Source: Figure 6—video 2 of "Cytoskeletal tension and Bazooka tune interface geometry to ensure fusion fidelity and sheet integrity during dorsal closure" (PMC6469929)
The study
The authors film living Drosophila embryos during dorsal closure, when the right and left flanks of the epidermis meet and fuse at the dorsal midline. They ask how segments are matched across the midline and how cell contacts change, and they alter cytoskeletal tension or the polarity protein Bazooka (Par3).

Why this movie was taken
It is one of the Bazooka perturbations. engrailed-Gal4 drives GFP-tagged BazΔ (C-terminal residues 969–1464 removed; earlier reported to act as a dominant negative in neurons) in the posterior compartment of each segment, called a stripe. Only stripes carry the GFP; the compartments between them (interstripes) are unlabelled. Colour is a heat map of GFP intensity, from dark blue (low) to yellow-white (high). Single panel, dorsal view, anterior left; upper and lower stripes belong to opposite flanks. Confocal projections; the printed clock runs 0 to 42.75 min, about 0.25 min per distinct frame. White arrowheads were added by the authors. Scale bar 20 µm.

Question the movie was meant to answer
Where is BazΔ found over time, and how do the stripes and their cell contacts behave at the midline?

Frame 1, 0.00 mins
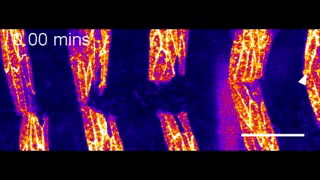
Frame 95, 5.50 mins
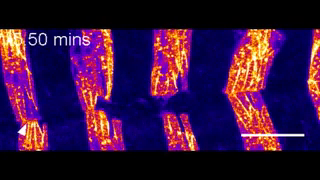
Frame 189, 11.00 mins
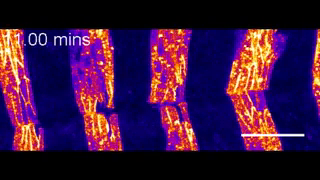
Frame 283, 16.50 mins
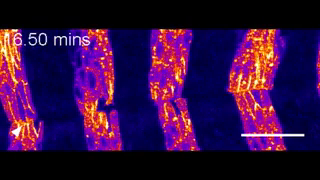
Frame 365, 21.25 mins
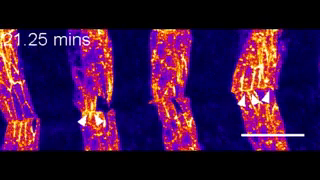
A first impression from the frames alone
Truncated BazΔ marks part of the free front before contact. Seen: BazΔ edges parts of the middle pair's unfused front from 0 min and during approach, mainly in one flank. Per the background notes, full-length Baz-GFP in the companion movie leaves the unfused front unmarked. Inference: the missing C-terminal region may help exclude Baz from the free edge, or high expression may overwhelm exclusion. The edge could also look bright because the cell surface folds there in projection.

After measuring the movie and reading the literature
Truncated Bazooka fills cells; no clear edge line
In one embryo, the truncated Bazooka protein fills the cells right up to their free edge, but in the two main fronts measured the edge is not distinctly brighter than the cell interior before the flanks meet.

The tests that would settle the cause cannot be run here: there is no neutral membrane marker, no z-stack, no expression-matched full-length control and no second BazΔ movie. What follows concerns two main fronts and two narrow lobes in one embryo.

Before the flanks meet, full-length Bazooka sits on side junctions and is missing from the free front; the paper states this for genomic Bazooka. The first reader saw truncated BazΔ edging parts of the middle pair's free front and suggested that the missing C-terminal region helps exclude it.

Enlarged, BazΔ fills the cells with a diffuse and dotted signal that stops at the free edge, brighter where side junctions reach it. I recovered approximate intensity and compared a thin rim with the cell body just inside. The ratio is 1.05 ± 0.06 in the upper flank (47 frames) and 0.90 ± 0.12 in the lower (38 frames). Sliding the upper measurement into the stripe gives 0.87-1.17.

Some results go the other way. The upper rim exceeds the interior in 39 of 47 frames, though by more than 15% in only 3; the lower does so in 13 of 38 and never by 15%. My first ridge comparison overstated the case, because its windows lay partly outside the tissue. With matched windows the front beats the interior in 17 of 47 upper frames and 10-16 of 38 lower frames. The second pair's lobes could not be traced reliably, and one gave a front win in 31 of 47 frames; they remain unresolved. The middle pair's lobes, remeasured, give 1.02 and 0.92.

A synthetic 30% line makes the upper front win 47 of 47, so a distinct line there would have been found. A 15% line wins 36 of 47, and the lower flank is less sensitive (26 of 38 at 30%), so a faint line cannot be excluded.

The BazΔ front is nearer its side junctions in brightness (0.65-0.67) than the one full-length front measured (0.18-0.35). I infer that the raised cell-body signal causes this; the paper reports a vesicular, cytosolic BazΔ pool and late, less tight recruitment after fusion. Projection may add to the upper excess. Figure 6B marks BazΔ only at fused contacts.

So a distinct front-specific signal is not confirmed in the two main fronts, and the proposed C-terminal role has little to explain. I give weak true recruitment about 7%.

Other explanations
1. Projected fold or thicker edge giving the slight upper excess. For: projections of 7-8 slices. Against: lower flank shows none. Untested without z-stacks. About 10%; compatible with the best explanation.
2. Side-junction tips and vesicles at the front. For: the time-averaged upper front has two bright spots near side junctions and is dimmer between them. Part of the best explanation.
3. Weak true BazΔ recruitment to the free membrane through loss of the C-terminal region. For: excess in 39/47 upper frames. Against: lower flank 13/38; over 15% in only 3/47 and 0/38. About 7%.
4. Overexpression overwhelming exclusion. Expression not matched; untested. With no clear front enrichment there is little to explain. About 3%.

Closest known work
PMC6469929 (source, opened): nearest. Same: diffuse/vesicular BazΔ and Bazooka missing from unfused fronts. Different: it does not discuss BazΔ at the unfused front. What is left as new is only a front measurement in one embryo, with no clear enrichment.
PMC9290619 (Par-3 review, keyword passages only): lists Krahn 2010 (phosphoinositide targeting) and Kullmann and Krahn 2018 (redundant localisation), neither opened.
PMC7785826 (E-cadherin and polarity review, keyword passages only): nothing on Baz at a free front in the passages seen.
PMC2885938 (abstract only): Baz excluded from the apical domain by aPKC phosphorylation, a different exclusion.
From memory, not found by search: a 2013 Development paper on Par3/Bazooka and phosphoinositides at the dorsal closure front; a lead only.

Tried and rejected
Front tracing that jumped to the other flank late; replaced. Columns aligned to their own first bright pixel, which favours an edge peak. Ridge windows partly outside the tissue, which favoured my reading; replaced by matched windows. Curve fits to narrow lobes and the second pair, which followed lobe sides; middle-pair lobes remeasured, second-pair lobes left unresolved. Inward-shift null for the lower flank runs out of tissue (1.90 ± 1.00 at 14 px) and is not used. Baz-GFP rim/interior is threshold sensitive; the lower Baz-GFP flank was unmeasured because of background glow.

